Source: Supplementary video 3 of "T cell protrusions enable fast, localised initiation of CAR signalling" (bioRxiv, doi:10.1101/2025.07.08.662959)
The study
The authors film living Jurkat T cells carrying a chimeric antigen receptor (CAR) against HER2 as they meet HER2-positive SK-BR-3 breast cancer cells, and ask how membrane shape relates to where the receptor and signalling proteins are found.

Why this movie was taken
It is part of the description of early contacts between the T cell and its target. It is a single-panel live confocal time-lapse at 37 °C of a Jurkat cell and an SK-BR-3 cell. The T cell most likely expresses HER2-CAR-GFP and the evenly distributed plasma membrane marker SNAP-CAAX. The colour key is not given; it is inferred that cyan is the T cell membrane marker, yellow the CAR, and magenta the SK-BR-3 cell stained with a plasma membrane dye (CellMask Orange). The printed clock (min:s) runs from 00:00 to 04:56 over 75 frames, about 4 s apart. No scale bar is shown.

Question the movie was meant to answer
How do the surfaces of the two cells behave when they meet, and does the distribution of the CAR change, where and when?

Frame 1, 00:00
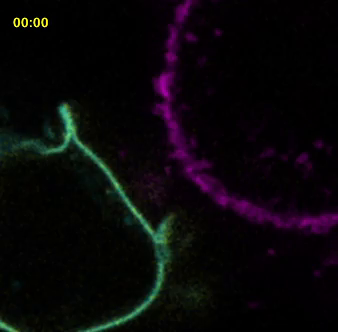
A T cell carrying an anti-HER2 CAR is facing a breast cancer cell that displays HER2, and the two have not yet touched in this optical plane. The CAR is a membrane protein with an antibody-derived domain outside and signalling motifs inside. In other CAR T cells, binding antigen gathers receptors and favours phosphorylation of those motifs by Lck, starting activation. For that to happen, the membranes must come within molecular reach across bulky surface glycoproteins, and thin, actin-supported protrusions are good candidates for making the first touch. The membrane marker serves as the reference: CAR rising relative to it would mean receptor enrichment, whereas both rising together could simply mean folded or overlapping membrane.

At present the T cell is already extending its surface: a projection stands at each end of the flattened side facing the target, and the lower one leans toward the cancer cell. CAR and marker run together along the smooth cell body, so the receptor looks roughly even before contact. The CAR-rich fringe on the lower projection may be real, or the projection may have moved between channel exposures. The cancer cell's membrane is rougher, with short bumps probably reflecting microvilli or small ruffles, and its internal dye spots are probably endocytosed membrane.

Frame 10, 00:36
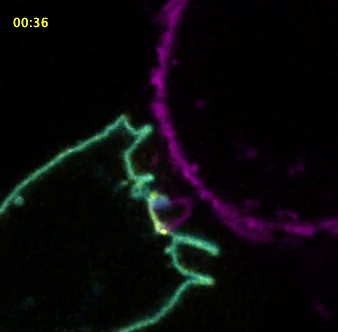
The CAR is now gathering at one small contact, and a cancer cell protrusion appears to make it. The faint target membrane in the gap at 00:00 was probably this structure lying out of focus. By 00:08 it reaches the T cell, where a CAR-rich spot appears, and by 00:36 it is a thin loop against a CAR-rich stretch, brightest at the loop's lower foot. The marker does not rise in proportion, so folded membrane alone is a poor explanation. Diffusing CARs are probably being trapped by HER2, which other work finds concentrated on SK-BR-3 protrusions; capture within seconds fits receptor diffusion over such short distances. The loop probably joins the cancer cell outside this plane, though a shed vesicle is possible.

Meanwhile the T cell advances and its smooth face buckles into ruffles and finger-like projections, probably through actin remodelling. These free projections keep a near-even CAR-to-marker balance, so protruding alone does not concentrate the receptor.

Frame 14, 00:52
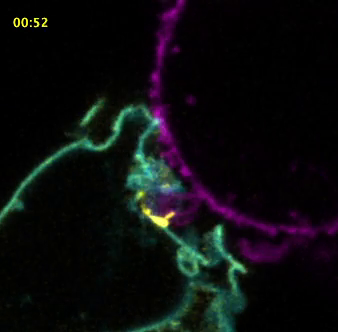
The T cell is packing more CAR into its first contact. Over 16 s the stretch against the cancer cell's loop condenses into an intense patch at the lower foot, with smaller spots above. The marker shows no matching rise, and CAR stays near-even on membrane just beyond the patch, as expected if HER2 binding holds receptors there. From 00:44 a short CAR-rich spur follows the loop outward, perhaps a T cell finger gripping it. The loop now appears to join the cancer cell body, making a shed vesicle less likely.

Touching alone has not done the same elsewhere: the T cell's upper corner reaches the cancer cell body at about 00:44, without clear CAR enrichment by 00:52. HER2 may be sparser there, or the membranes not yet close enough.

Meanwhile, ruffling accelerates. The two lower projections fold together around a ring-shaped pocket, possibly a forming macropinosome, while a broad sheet sweeps into the plane beside them, probably driven by branched actin.

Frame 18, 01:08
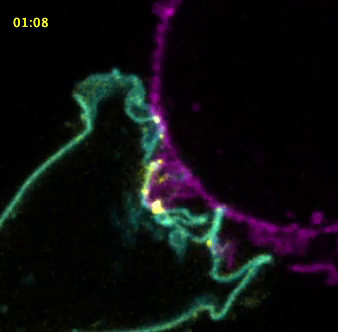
The T cell is now concentrating CAR at several separate contacts. At its upper corner, CAR-rich spots appear by 01:00, about 16 s after first touch, and persist. This revises the earlier contrast: contact with the cancer cell body can gather receptor too, only later, perhaps once the membranes come close enough or enough HER2 diffuses in. Along the first contact, the lower patch stays intense and compacts, the spur fades, and CAR enrichment extends up the T cell face as more target membrane fills the pocket.

A lower T cell finger reaches the cancer cell body at 01:00, yet its tip shows no clear CAR enrichment 8 s later. Instead, a CAR spot forms near the finger's base by 01:08, beside a faint wisp of cancer cell membrane, probably another target protrusion.

The ring-shaped pocket elongates, separates from the surface in this plane by 01:04, then blurs. That supports macropinocytosis, though a connection out of plane remains possible. Its membrane shows no CAR enrichment, and free ruffles also stay near-even.

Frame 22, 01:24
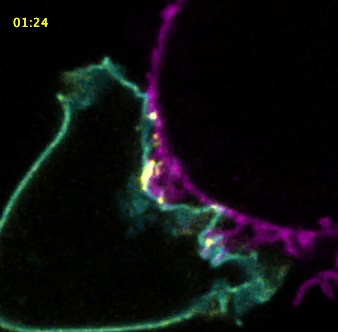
The T cell is turning scattered touches into a broader, still patchy interface. At the first contact, the strongest CAR accumulation shifts: the lower foot shrinks from 01:12–01:16 while the stretch above it thickens into the dominant patch. Clusters may be sliding along the membrane, perhaps pulled by actin flow, but new capture above and loss out of plane below would look the same. CAR spots also sit within the target membrane filling the pocket, possibly T cell fingers cut in cross-section.

Below, the target wisp now joins the cancer cell through a thin strand, supporting a protrusion. From 01:16 the T cell membrane folds around it and the CAR spot there enlarges. Some brightness could come from folding, but CAR still exceeds the marker. The neighbouring finger's tip gains modest CAR by 01:20, about 20 s after touching, a delay like that at the upper corner.

The upper contact spreads upward without immediate enrichment. Just below its main spot, the T cell membrane draws back from 01:20, yet a CAR spot it carried stays at the cancer cell surface, across a marker-poor gap. HER2 probably holds that CAR on a thin T cell tether or in membrane left behind. The lower projection swells, narrows, then becomes a broad ruffle, with CAR still near-even.

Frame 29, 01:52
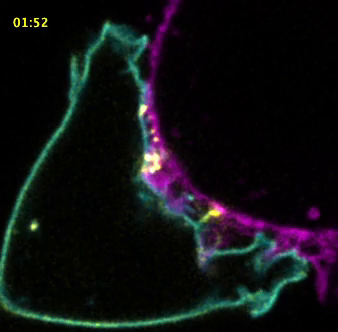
The T cell is strengthening its grip at the finger between the first contact and the lower pocket. Its tip was only modestly enriched at 01:24, but CAR intensifies sharply by 01:32–01:36. By 01:44–01:52 the finger is a CAR-rich bridge with little marker, anchored beside bright cancer cell membrane, as expected if receptors diffuse in and HER2 holds them.

The first patch breaks into a ring-like group of bright spots reaching into the target membrane, probably CAR clustered around interlocking protrusions. Above it, a short chain of CAR spots persists on the cancer cell side of a gap, while the T cell's marker-rich edge lies apart. CAR therefore stays at the target where the main T cell membrane does not touch, probably on fine tethers or in fragments left behind.

Contact does not always retain receptor in view: around the lower wisp, the folds open into a pocket filled with target membrane and the CAR spots disperse or leave the plane. Beyond it, the broad ruffle resolves into two projections around another target protrusion, without clear CAR enrichment about 20 s after membranes first overlap, so slower capture or scarce HER2 is possible.

Meanwhile, the T cell's upper end extends along the target. A CAR-and-marker spot inside at 01:52 may be an endosome, though its origin is unseen.

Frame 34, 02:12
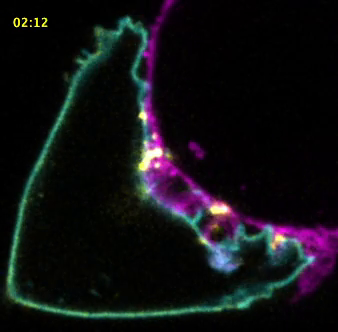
The T cell is starting to capture CAR at its lowest contact, where two projections flank a cancer cell protrusion. A faint signal at 02:04 becomes a distinct spot by 02:08 and spreads along the notch by 02:12, so the earlier lack of enrichment was delay rather than absence, probably while the membranes came close enough or HER2 accumulated.

At the finger, CAR fades along the shaft after 02:00 but stays packed against the cancer cell, as expected if HER2 holds the tip. The shaft may have thinned or left the plane; whether the tip has broken off is unclear. Within the pocket, CAR concentrates at the wall and in a central spot, then both fade.

Beneath the pocket, a patch of T cell marker mixed with target dye grows from 02:00 with little CAR. It is probably a target protrusion indenting the T cell, perhaps an early step toward trogocytosis, so close overlap does not guarantee enrichment.

The first contact's ring condenses into a bar spanning the cells. The internal spot shifts and fades, consistent with a mobile vesicle.

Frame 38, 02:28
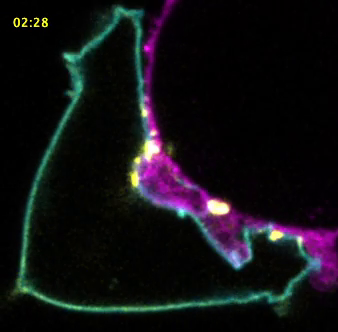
The cancer cell is pushing deep into the T cell, or the T cell is folding around it. The mixed patch beneath the pocket opens by 02:28 into a wedge filled with target membrane and continuous with the pocket, so it was probably obliquely cut, closely apposed membrane, which weakens the trogocytosis idea. The T cell membrane lining the wedge still shows little CAR, perhaps because HER2 is sparse there or the gap is too wide.

Elsewhere CAR stays concentrated. The finger's tip rounds into a compact, intense oval on the cancer cell while the neighbouring T cell strand thins and fades, leaving a marker-rich bead at its base. The tip may have pinched off, or still connect out of plane. Beside the first contact, small spots grow by 02:28 into a bright patch on the indented T cell face, and the lowest contact's CAR compacts as its notch flattens.

The T cell's CAR-poor upper end touches the target at 02:16 but peels away from 02:20, while contact persists at the CAR spots below, consistent with CAR–HER2 bonds helping adhesion.

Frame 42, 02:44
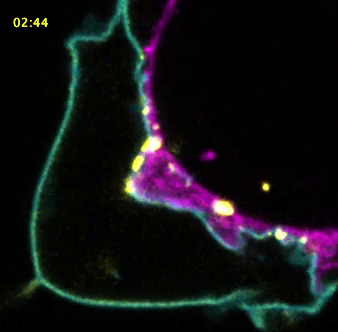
The T cell is lengthening at both ends while its rear edge moves inward, probably through actin-driven protrusion with contraction behind. Its upper end extends past the field but leans further away from the target, so the peeling continues there. Lower down, its rippled face meets a bump on the cancer cell by 02:40, where a faint CAR spot appears and sharpens by 02:44; contact at one small point can therefore begin to gather receptor. Below, CAR-poor folds extend around the cancer cell's lower lobe.

CAR enrichment grows mainly from existing contacts. On the indented face, it spreads down to the pocket's corner by 02:36 and resolves into separate dense clusters by 02:44; at the lowest contact, a second spot brightens. The wedge becomes shallower yet stays CAR-poor, so close overlap still isn't enough.

The finger's tip remains intense without a visible shaft. At 02:36 an isolated CAR spot appears within the cancer cell's outline, with little marker or dye, and persists. It may be transferred T cell material, but its origin and whether it is internal are unresolved.

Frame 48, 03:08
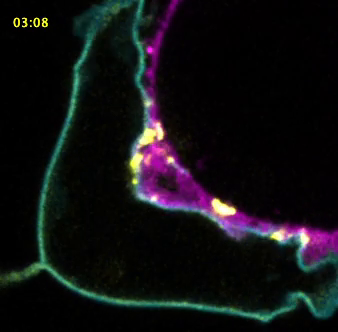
The T cell is consolidating CAR at its established contacts while continually rearranging it. On the indented face, separate clusters join into a nearly continuous band by 02:52, then break into patches by 03:08 as the membrane bows. Such reversible merging suggests the clusters remain mobile, perhaps moved by actin, although tilting of the face could also alternately reveal and hide them. A small CAR spot appears on the pocket's formerly CAR-poor floor at 02:56 and persists.

At the lowest contacts, the second spot enlarges on a T cell ridge beside a target lobe, while the T cell membrane cupping that lobe stays CAR-poor. The wedge flattens, also without enrichment. At the upper end, a faint CAR-bearing strand spans the gap to the target bump at 02:56; a CAR spot then flares on the T cell membrane opposite the bump at 03:00 and is gone by 03:08, as that end ruffles away. This capture is brief, perhaps because too few bonds form to hold the membranes together.

The isolated spot shifts, dims and is gone by 02:56, so it was mobile and probably left the plane. Inside the T cell, a CAR-rich spot appears from 02:52 to 03:00, probably a passing endosome. A lengthening fibre behind the inward-moving rear is probably a retraction fibre.

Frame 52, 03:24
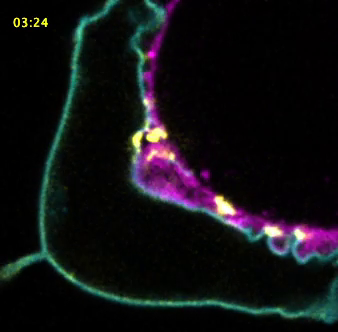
The T cell is gathering CAR toward the upper neck of the pocket. The patch on its indented face climbs steadily over 16 s toward the nearly stationary upper cluster, moving farther than the pocket floor rises, so bending of the face cannot explain it all. Actin flow probably drags the clustered receptors, although tilting could contribute. The upper patches compact, and by 03:24 a gap free of target dye separates them from the climbing patch.

Capture is not permanent everywhere: the small spots lower on the face and on the floor fade by 03:20. Inside the pocket, CAR sharpens into an arc from 03:12, probably along a thin T cell fold or finger among target protrusions.

Below, the T cell wraps a small target lobe from 03:16, forming a CAR-poor cup with CAR concentrated at its mouth. This again suggests capture favours particular sites within a contact, perhaps where membranes are closest or HER2 densest. The upper end swings back: its ruffled tip reaches the target without clear enrichment, but lower down the membrane touches the target bump at 03:20 and a small CAR spot forms exactly there, dimming by 03:24. The bump may be richer in HER2, or simply the point of closest approach.

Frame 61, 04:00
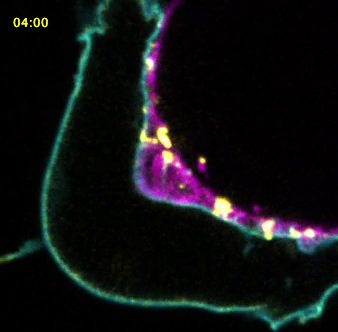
The T cell is zipping its upper end back onto the cancer cell, and this time the contact holds CAR. From 03:28 to 03:36 the T cell membrane bows away from the target bump, yet a faint, marker-poor CAR spot stays at the bump, probably on a fine tether or in membrane left by the earlier touch. The T cell closes onto the target above it by 03:36–03:40. The bump's spot brightens at 03:40, before the membrane beside it fully returns, and persists as the gap closes by 04:00. CAR exceeds the marker there, so HER2 binding probably holds this returning edge.

At the pocket's neck, the climbing patch stalls and breaks up, leaving a thin CAR-rich bridge toward the upper cluster, which stretches along the target. The arc inside lengthens, then contracts by 04:00 into a compact spot on a marker-containing stalk, supporting a T cell finger with CAR concentrated at one end.

Below, the T cell cup around the nearer target lobe flattens from 03:48 yet keeps its CAR cluster, so that cluster outlasts the curvature; the outer lobe stays cupped. A CAR spot flashes near the rear at 03:48, probably a passing vesicle. By 04:00 another sits beside a dye-positive spot within the cancer cell outline, possibly transferred material.

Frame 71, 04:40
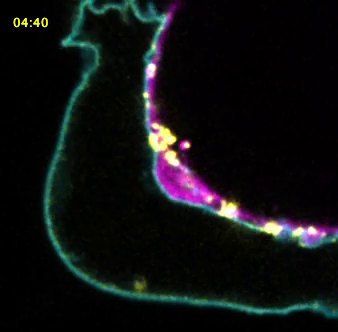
The T cell is drawing its indented face toward the cancer cell, shrinking the pocket and bringing CAR clusters at its neck together. The CAR-rich bridge shortens from 04:08. By 04:28 to 04:40 its two ends have met in a lobed, ring-like assembly around a small core of target dye, probably T cell folds gripping a target protrusion. This looks more like gathering of existing clusters than fresh capture, although actin flow and membrane closure can't be separated here. Most of the closing pocket wall remains CAR-poor.

The T cell finger's stalk fades after 04:20, but its tip stays packed with CAR against the target. The zipped upper contact also holds its spot, consistent with stable HER2 binding.

Within the cancer cell outline, a spot carrying CAR and dye comes and goes, then appears nearer the neck at 04:40. If it is one vesicle, it is mobile, but its origin remains unresolved. A diffuse, marker-poor CAR signal inside the T cell's rear persists from 04:28, probably an internal compartment.

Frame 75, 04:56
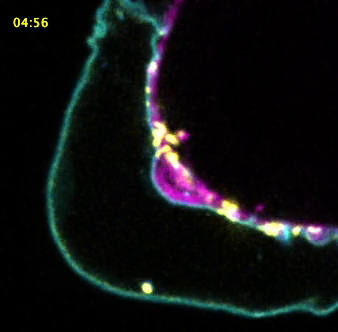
The T cell's CAR-rich assembly at the pocket's neck is now being pulled apart and extended into the cancer cell's outline. Its compact ring opens at 04:48 into a rod that meets the dye-positive spot, branches by 04:52, and leaves a separate CAR-rich oval by 04:56. The rod is probably a T cell finger or CAR-lined fold pushed or drawn inward by actin, or engaged membrane being taken up by the cancer cell. The spot's meeting with it makes a link to this contact more likely than a free vesicle, but neither transfer nor scission is established.

The pocket stops shrinking and its T cell wall stays CAR-poor, while the upper and lower contacts keep their CAR clusters. On the free upper rear, a projection collapses without concentrating receptor. The CAR signal inside the rear, diffuse and fluctuating until 04:52, becomes an intense round spot at 04:56, probably an endosome entering focus rather than sudden new uptake.

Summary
The T cell's CARs presumably diffuse in its membrane until HER2 on the cancer cell holds them. Both cells supply contact structures, while actin probably drives T cell ruffling and spreading. At 00:00 the cells are apart and CAR broadly follows the membrane marker. A cancer cell protrusion touches by 00:08 and CAR gathers there, becoming intense by 00:52. By 01:08 separate contacts carry CAR; several become enriched only 16 s or more after apparent touch. The T cell then folds around target protrusions: a finger tip packs with CAR by 01:52, and the lowest contact follows at 02:08–02:12. Its rear moves inward from about 01:36, fastest before 03:00, as the front lengthens along the target. Contact CAR climbs until about 03:00, then levels off while clusters merge, split and move toward the pocket's neck (03:08–03:24). The upper end reattaches at a bump already carrying CAR (03:28–04:00). Clusters meet at the neck by 04:40, and the assembly extends into the cancer cell's outline by 04:56. The interface remains patchy throughout.

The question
The movie answers this partly. Both surfaces deform: target protrusions indent the T cell, while T cell ruffles and fingers fold, grip and flatten. CAR distribution clearly changes, from near-even at 00:00 to patches at contacts by 00:36–01:08, growing until about 03:00 and persisting to 04:56. Free protrusions never become enriched, so protruding alone does not concentrate CAR; nor does contact always do so, as the pocket's floor shows at 02:28 and 03:24. HER2 binding is the likely cause, but HER2, actin and signalling are unlabelled. One cell pair, one plane and an inferred colour key leave mechanism and generality open.

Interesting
1. T cell membrane lining the pocket's floor stays about as CAR-poor as free membrane, apart from one small spot (02:56–03:16), despite abundant target membrane beside it (02:28–04:56). HER2 may be sparse there, or a glycocalyx gap too wide. The pattern is clear; its cause is uncertain. Label HER2, measure membrane spacing by electron microscopy, and trim the glycocalyx.

2. The T cell's free membrane loses CAR from the contact side backward. Relative to a steady marker, CAR near the target falls by about a quarter by 01:20–01:36, whereas the far rear holds until about 03:00 and then falls by about a third. Uniform bleaching should not produce this order, so contacts probably drain a mobile pool that refills by diffusion. Quantify it in 3D against HER2-negative targets and a binding-dead CAR.

3. CAR can stay with the cancer cell when T cell membrane withdraws: spots remain at its surface across a marker-poor gap (01:20–02:08, 03:28–03:36), and CAR-rich structures extend into its outline (04:48–04:56). Fine T cell tethers or fingers could explain this, as could transfer, which tumour cells show in other CAR systems after longer contact [PMC10749292]. The spots are clear; transfer is not. Use fast volumetric imaging, a surface-accessible quencher of CAR tagged outside the cell, and inhibitors of actin or dynamin.

